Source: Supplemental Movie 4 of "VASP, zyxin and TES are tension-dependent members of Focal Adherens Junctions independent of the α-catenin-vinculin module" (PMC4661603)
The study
The authors study actin-regulating proteins (VASP, zyxin, TES) in cultured human umbilical vein endothelial cells (HUVECs) and ask how they relate to cell-cell junctions and to the mechanical tension on them.

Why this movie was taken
It is one of a set in which the Rock inhibitor Y-27632 (10 μM) is added to lower actomyosin contractility during live imaging. For these experiments, the text says cells were first given thrombin for 5 minutes, which raises contractility. Cells express mCherry-α-catenin, used as a constitutive junction marker, and eGFP-VASP from lentiviral vectors. Left panel: α-catenin (grey). Middle: VASP (grey). Right: merge, α-catenin red, VASP green. Widefield microscopy, 60x objective, 37 °C. The printed clock (hh:mm:ss) runs from -00:06:30 to 00:15:30 over 45 frames, about 30 s apart; Y-27632 is added at 00:00. No scale bar. Images were sharpened and contrast-adjusted, with background subtraction or blur where appropriate.

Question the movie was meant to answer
Does the distribution of VASP at cell-cell contacts, compared with α-catenin, change after Rock inhibition, and if so when and where?

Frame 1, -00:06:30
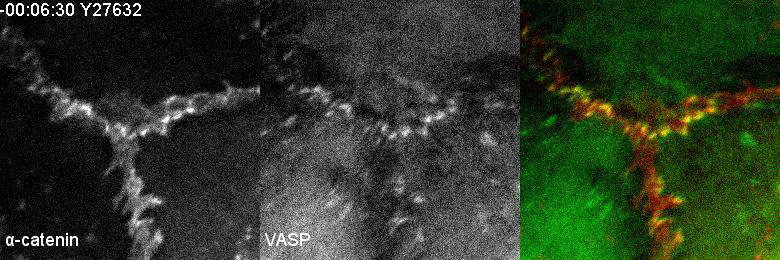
Three endothelial cells meet here at a shared corner, held together by adherens junctions in which VE-cadherin binds its counterpart on the neighbouring cell and α-catenin, via β-catenin, couples it to actin. Rho kinase (Rock) keeps myosin II active, so actin bundles pull on these contacts; thrombin, given beforehand, raises that pull through RhoA. In other work, stretched α-catenin exposes a vinculin-binding site, and VASP, which promotes actin filament elongation, gathers at loaded adhesions, often through zyxin. Y-27632 will test whether junctional VASP depends on this contractility while α-catenin reports whether the junction itself persists.

Before the drug, the junctions look remodelling and probably under tension: α-catenin forms jagged bands with short oblique fingers, especially along the contact running down from the corner, resembling the focal adherens junctions pulled by radial actin bundles. VASP occupies only part of this α-catenin territory, concentrating in discrete spots along the two upper contacts and at some fingers of the lower one, and is sparse just below the corner. VASP streaks away from the contacts, without matching α-catenin, are probably focal adhesions at the cell base. Diffuse VASP differs between cells, probably reflecting expression level or cell thickness. Neither force nor actin is imaged directly.

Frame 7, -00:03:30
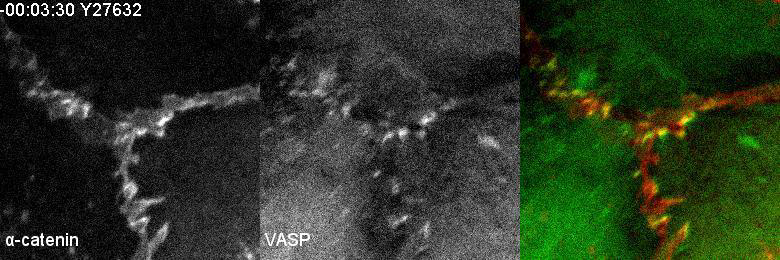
The thrombin-treated cells are still rearranging their contacts before any Rock inhibitor arrives, so this is the baseline against which the drug must be judged. The contact below the corner thins into a narrower α-catenin strand over these three minutes, while its lower fingers become more distinct and extend obliquely into the right-hand cell, as expected if actin bundles pull across the junction. The upper right contact narrows and straightens, but α-catenin stays continuous along it.

VASP remains at finger tips and in a row of spots beside the corner, while its spots farther out on the upper right contact weaken although α-catenin persists. VASP can therefore leave a junction without the drug, probably as local load or actin attachment changes. A diffuse VASP patch appears in the last minute beside the upper left contact without matching α-catenin, perhaps a small protrusion or ruffle. Several streaks in the left-hand cell fade, consistent with focal adhesion turnover.

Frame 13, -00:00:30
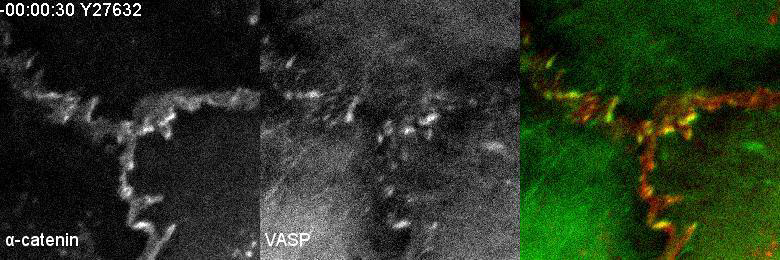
Contractile remodelling continues until just before the drug, with VASP still closely attached to selected parts of the junction. On the upper left contact, one α-catenin finger near the corner gradually lengthens and straightens into a slender oblique strand. VASP lines it and becomes concentrated toward its lower end, probably where an actin bundle pulls. The neighbouring α-catenin mesh holds much less VASP, so cadherin complexes alone do not set VASP level.

Beside the corner, the VASP row persists and breaks into short fingers along the lower margin of the upper right contact. Behind it α-catenin spreads into a broader, fainter band, probably overlapping membranes under less load. The lower contact thins further but keeps its VASP-tipped fingers.

The diffuse VASP patch vanishes within 30 s, supporting a transient ruffle. Fine oblique VASP lines emerge in the left-hand cell, possibly stress fibres, which would fit sustained contractility.

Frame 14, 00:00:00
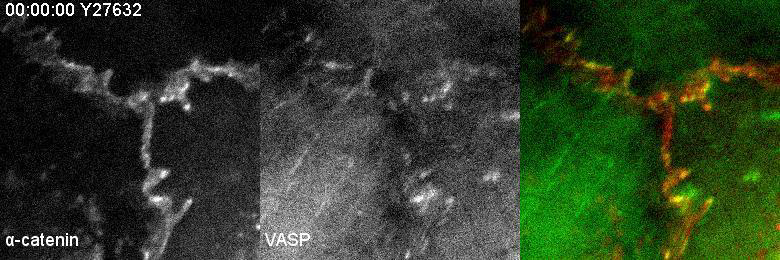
The drug goes on at this moment, so little Rock-dependent change is expected yet; the cells mainly show remodelling of junctions loaded before the drug. However, the junctions change more in this one step than in any earlier 30 s, even after allowing for a shift of the whole field, so a handling effect, a focus change or a very early response cannot be separated here. The shared shift itself is most likely the stage moving at drug addition, not contraction or migration.

The junction below the corner has smoothed from a beaded strand into a straighter, thinner α-catenin line with little VASP. At its lower fingers, VASP instead spreads into a bright, broad patch extending beyond α-catenin, and a second, rounded VASP patch appears in the right-hand cell. Both are perhaps local protrusion or actin assembly. Beside the corner, the broad, faint α-catenin band contracts, leaving a weak stretch next to the VASP row.

VASP spots on α-catenin are as many as 30 s earlier but somewhat dimmer. VASP lines in the left-hand cell stand out at least as clearly as before, suggesting its stress fibres are still intact.

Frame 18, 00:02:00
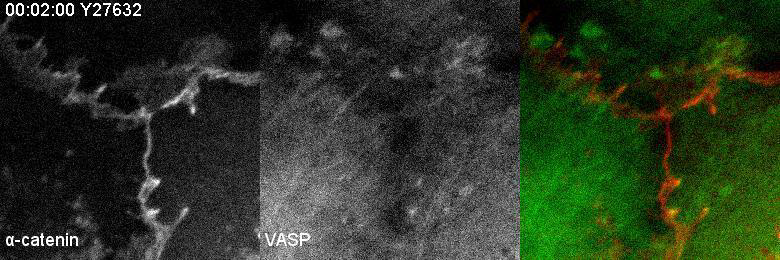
Rock inhibition is now separating VASP from the junctions while the cadherin complexes stay in place. VASP dims at the upper left contact and beside the corner within the first minute. The bright patch at the lower fingers shrinks stepwise to a few faint spots by 2 min, although α-catenin still marks those fingers. Over these 2 min, junctional VASP above its surroundings falls by about two thirds, but α-catenin by only about an eighth. Since α-catenin remains crisp and new VASP patches appear elsewhere, bleaching or defocus is unlikely to explain this. Loss at several contacts at once goes beyond the local turnover before the drug. Probably, falling myosin II activity unloads the junctional actin and removes VASP's binding sites.

The contact below the corner thins further and begins to bend, as a slackening junction might. The rounded VASP patch in the right-hand cell, which appeared only as the drug went on, peaks at 0:30 and is gone by 1:30, so it was a brief actin-rich event rather than a long-lived adhesion. Fewer VASP lines remain in the left-hand cell, fitting weaker stress fibres.

Above the upper contacts, faint α-catenin sheets spread, with diffuse VASP patches nearby from about 1:30. These are probably overlapping lamellae or ruffles, where VASP supports protrusive actin.

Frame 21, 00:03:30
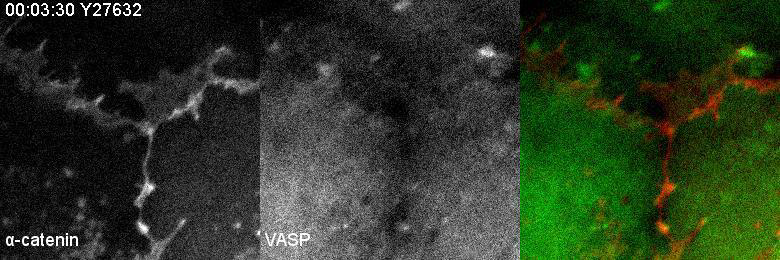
Rock inhibition has now left the junctions with almost no distinct VASP, while VASP gathers in mobile patches beside them. The last oblique VASP lines in the left-hand cell fade between about 2:30 and 3:30, as expected if its stress fibres lose myosin-driven tension and disassemble. The lower contact keeps only faint VASP spots, although α-catenin continues to mark it. There, the α-catenin loop narrows into a strand with two compact beads and its side fingers shorten, probably because actin bundles no longer pull them out. The bend noted earlier does not grow, so it is weak evidence of slack.

Above the upper right contact, diffuse VASP condenses by 2:30 into a bright patch, which then sits at the tip of a thin α-catenin-bearing extension. Smaller patches near the upper left contact come and go. This fits VASP supporting actin growth at protrusive membrane. In fibroblasts, Y-27632 also drives membrane protrusion, attributed to lowered contractility (PMC4766498); Rac may take part here, but it is not measured.

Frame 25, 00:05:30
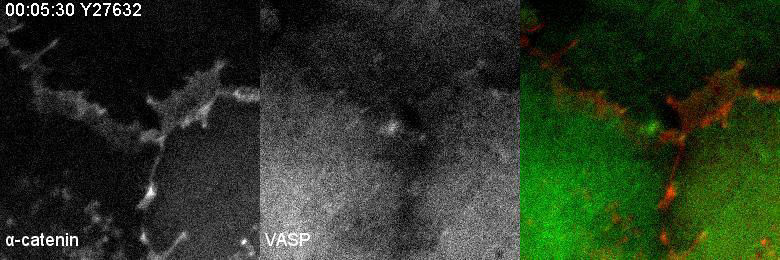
With Rock still inhibited, VASP remains largely detached from the α-catenin-marked junctions and moves between short-lived sites at the cell margin. VASP at the tip of the upper right extension fades stepwise until little is left at 5:30, although the α-catenin-bearing tip persists. A new patch appears faintly at about 4:30 and is bright by 5:00 beside the corner, where the upper left contact borders a small area dark in both channels. That area may be a gap between the cells, and the patch a local lamellipodium assembling actin at its edge, but the gap has not clearly closed.

α-catenin along the upper left contact spreads from a jagged line into a broader, smoother band, probably overlapping membranes no longer pulled into fingers. Below the corner, the α-catenin strand becomes thinner and fainter as the corner shifts toward the right-hand cell. Because the strand is now straighter, its earlier bend looks less like lasting slack. Only faint VASP specks lie on the contacts, so there is no recovery of the tension-associated rows.

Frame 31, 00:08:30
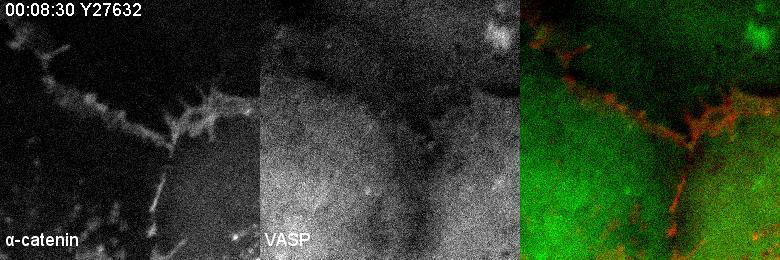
With Rock still inhibited, the cells keep reshaping their contacts without restoring the VASP rows. The VASP patch beside the corner vanishes within 30 s, so it was a brief actin-rich protrusion or ruffle. The steadiest VASP left on the contacts is two faint specks that recur in frame after frame, one at the three-cell corner and one at the tip of a finger on the lower margin of the upper right contact. A small tricellular site may thus keep some VASP-binding actin without strong Rock activity. A new VASP patch emerges from about 7:00 inside the upper cell, well away from α-catenin, and is bright by 8:30, probably another ruffle. VASP can therefore still cluster strongly, just not on the junctions.

The α-catenin sheet at the upper right contact shrinks and opens into a perforated mesh with short spikes, while the upper left band narrows to a beaded line. The broad overlaps seen earlier were thus transient, probably as lamellae withdrew or cadherin complexes regrouped. Below the corner, α-catenin nearly disappears from the upper stretch, and the bead lower down draws out into a thin strand. This contact may be locally weakening, but a break is not clear. Renewed narrowing and spikes with so little VASP show that junction shape alone is a poor readout of tension.

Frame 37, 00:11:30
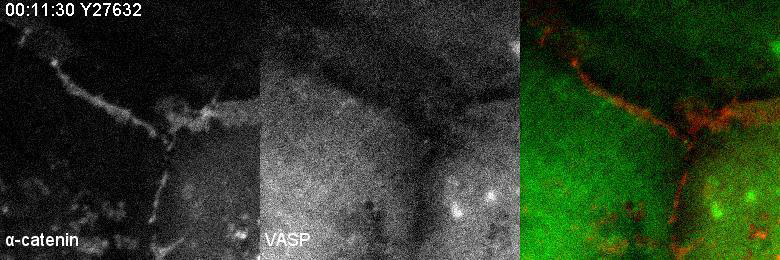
With Rock inhibited for over 11 min, VASP still assembles readily, but mainly inside the right-hand cell rather than on the junctions. The patch in the upper cell fades by about 9:30, just as a new VASP spot, faint at 9:00, brightens in the right-hand cell. It enlarges by 10:00, splits by 10:30, and its pieces separate and begin dimming by 11:30. This outward break-up suggests a dorsal ruffle or small actin wave rather than a stable adhesion. A faint α-catenin haze there at the end may simply be thicker, folded membrane.

Along the upper left contact, α-catenin consolidates into a smoother, narrower line with only faint VASP specks, plus a brief VASP patch at its far end at 9:00. The speck at the three-cell corner persists. The upper right contact loses most of its spikes, and a diffuse α-catenin sheet appears beside the corner by 11:30, probably a new membrane overlap.

Below the corner, the last α-catenin puncta fade, and by 11:30 no α-catenin rises above background between the corner and the top of the thin strand. Cadherin complexes have thus become locally depleted, though widefield α-catenin alone cannot show whether the membranes have parted.

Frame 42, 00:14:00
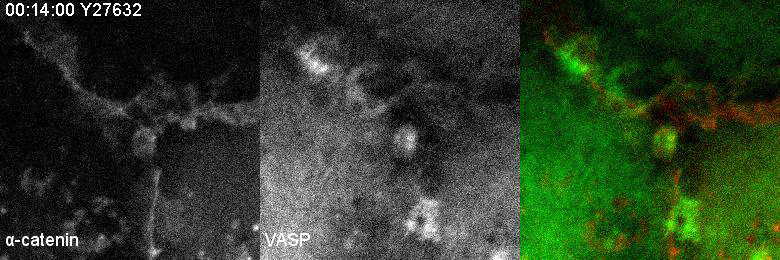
With Rock still inhibited, the cells switch from isolated ruffles to a burst of VASP-rich protrusive activity around the junctions. VASP patches appear faintly above the corner at 12:30 and multiply by 13:00. The strongest then develops at the far end of the upper left contact by 14:00, while those above the corner weaken. Underneath, α-catenin broadens from a crisp line into lobes and loops. Just below the corner, a rounded α-catenin lobe forms by 13:30 and fills with VASP by 14:00, next to the stretch that still lacks α-catenin. This resembles junction-associated lamellipodia, which in other endothelial work form where VE-cadherin is diluted along a contact and lay down new adhesion sites (PMC5738342). These broad, fast patches do not look like restored tension-bearing VASP rows.

In the right-hand cell, one VASP patch brightens again at 12:30, then enlarges and opens into a ring, which favours a spreading actin wave or circular ruffle. By 14:00 the ring reaches the lower contact and VASP is bright on the α-catenin strand there. The strand has grown longer and more continuous, with little VASP along its upper part, so this lower part of the contact has persisted.

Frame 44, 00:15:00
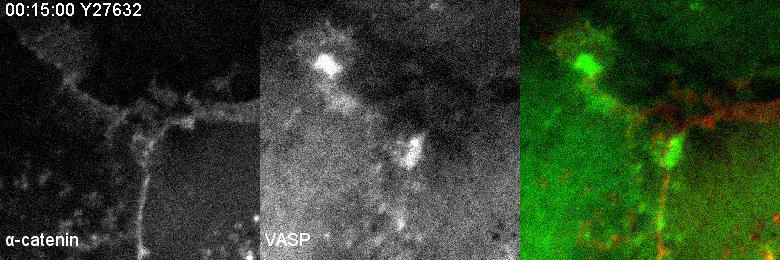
The endothelial cells now rebuild the sparse stretch of contact below the corner, right where the VASP-filled lobe formed, while Rock stays inhibited. VASP in the lobe shifts to the side facing the right-hand cell and spills below the lobe at 14:30, when the stretch beneath still lacks α-catenin. By 15:00 VASP forms a bright crescent, and α-catenin both bridges the break and joins the upper right contact, leaving one continuous line. This order fits a junction-associated lamellipodium: actin growth pushes membrane over the neighbour, and cadherin complexes then gather in the new overlap. The timing alone cannot show that VASP causes the repair.

At the upper left contact, VASP spreads outward at 14:30, then condenses into a compact patch within a broad, faint α-catenin sheet, probably overlapping membrane. The VASP ring in the right-hand cell breaks down to a few specks by 15:00, as expected for a transient actin wave, but VASP remains on the lower part of the α-catenin strand where the ring had touched it. The strand stays crisp and poorer in VASP higher up. Contact repair has therefore not restored the VASP rows seen before the drug.

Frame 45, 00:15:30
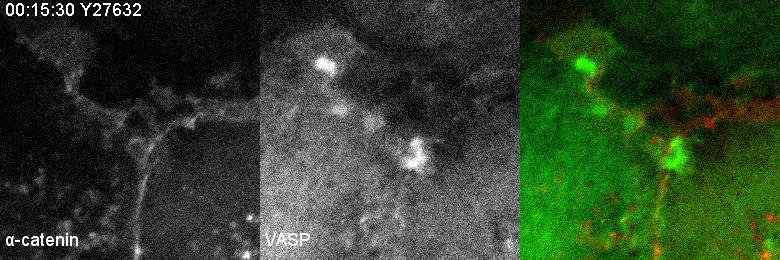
The endothelial cells keep extending actin-rich membrane at the rebuilt corner, and the repaired contact holds for these last 30 s. The VASP crescent advances toward the right-hand cell, becoming wider and ragged just beyond the still continuous α-catenin line. That fits the leading edge of a junction-associated lamellipodium with cadherin complexes behind it.

Along the upper left contact, diffuse VASP resolves into two weaker spots between the main patches, probably new small sites of actin assembly. The far patch shrinks slightly but stays in place, while the faint α-catenin sheet around it persists, suggesting a maintained membrane overlap. VASP on the lower contact weakens to a faint trace. The remaining VASP specks nearby lie mostly in the left-hand cell, while the right-hand cell, where the ring had been, is nearly clear.

Rock inhibition thus removed most junctional VASP within about 2 to 3.5 min, while α-catenin largely stayed and later reorganised. VASP's late return is patchy and probably protrusive, so Rock activity seems needed for the original rows, though tension was not measured.

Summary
Endothelial adherens junctions link neighbouring cells through cadherin and α-catenin, while myosin-driven actin pulls on them. From -06:30 to 00:00, thrombin-treated cells remodel jagged contacts with oblique α-catenin fingers. VASP forms spots and short rows on only part of this territory, and some spots turn over before the drug. After Y-27632, junctional VASP above its surroundings falls by about two thirds within 2 min, and almost all distinct spots are gone by 3:30. Linear VASP structures in the left-hand cell fade over the same time, probably stress fibres losing tension. α-Catenin persists, dimming more slowly; fingers along the lower contact shorten, though shapes keep changing. From about 1:30, VASP gathers in short-lived patches beside junctions or inside cells, probably ruffles or lamellipodia, while a faint speck stays at the three-cell corner. The contact below the corner becomes sparse by 8:30, and a stretch lacks detectable α-catenin from about 11:30 to 14:30. From 12:30, stronger VASP patches form around the junctions, with broad α-catenin overlaps. By 15:00, α-catenin bridges the sparse contact beside a VASP-rich lobe. At 15:30, VASP spreads beyond this contact, without restoring the original rows.

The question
Yes: VASP changes far more than α-catenin. At -06:30 and 00:00, VASP marks selected junctional sites; between 0:00 and 2:00 its junctional excess falls by about two thirds while α-catenin falls by about an eighth, and by 3:30 distinct VASP is almost gone. The 5:30 and 11:30 frames show junctions with only faint specks. Late VASP at 14:00 to 15:30 lies mainly in broad patches beside or over contacts, so it is probably protrusive. Waning thrombin is an unlikely cause: in the study's thrombin-only VASP movie, junctional VASP stays high for 32 min. Zyxin spots also decline after Y-27632 in the companion movie, though more slowly. The movie still follows one corner, a field shift and possible focus change came with the drug, and tension is not measured.

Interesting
1. VASP fills a lobe by 14:00, before α-catenin bridges the break at 15:00. Protrusion may reseal weak contacts without strong Rock activity. This is not obvious: in other endothelial work the myosin II inhibitor blebbistatin nearly abolished local lamellipodia (PMC4320108). The order is fairly clear, causation uncertain; test with faster imaging of actin and VE-cadherin, plus acute VASP sequestration or Arp2/3 inhibition.

2. VASP patches appear early but singly or briefly, and the strongest burst around the junctions comes only after 12 min of inhibition. The cells may shift slowly toward Rac-driven protrusion. After thrombin in cultured endothelial cells, active RhoA stayed high for 120 min and active Rac1 low for 30 min (PMC4320108), so simple recovery from thrombin is less likely. Confidence is low from one field; test with a Rac biosensor, vehicle and no-thrombin controls, and drug washout.

3. α-Catenin puncta inside the left-hand cell become more evident from about 2:30, although the field shift at 00:00 also brought more of this cell into view. From 8:30 to 14:00, VASP is slightly lower over the puncta than beside them. They could be endosomes with internalised junction proteins, or lysosomes holding acid-resistant mCherry. In other endothelial work, some vesicle-like structures pinched off from VE-cadherin invaginations lacked Rab5 and EEA1 (PMC5738342), so early-endosome markers alone may miss them. Identity is uncertain, and focus may contribute; test with surface-labelled VE-cadherin, Rab5 or LAMP1 markers, and an endocytosis block.

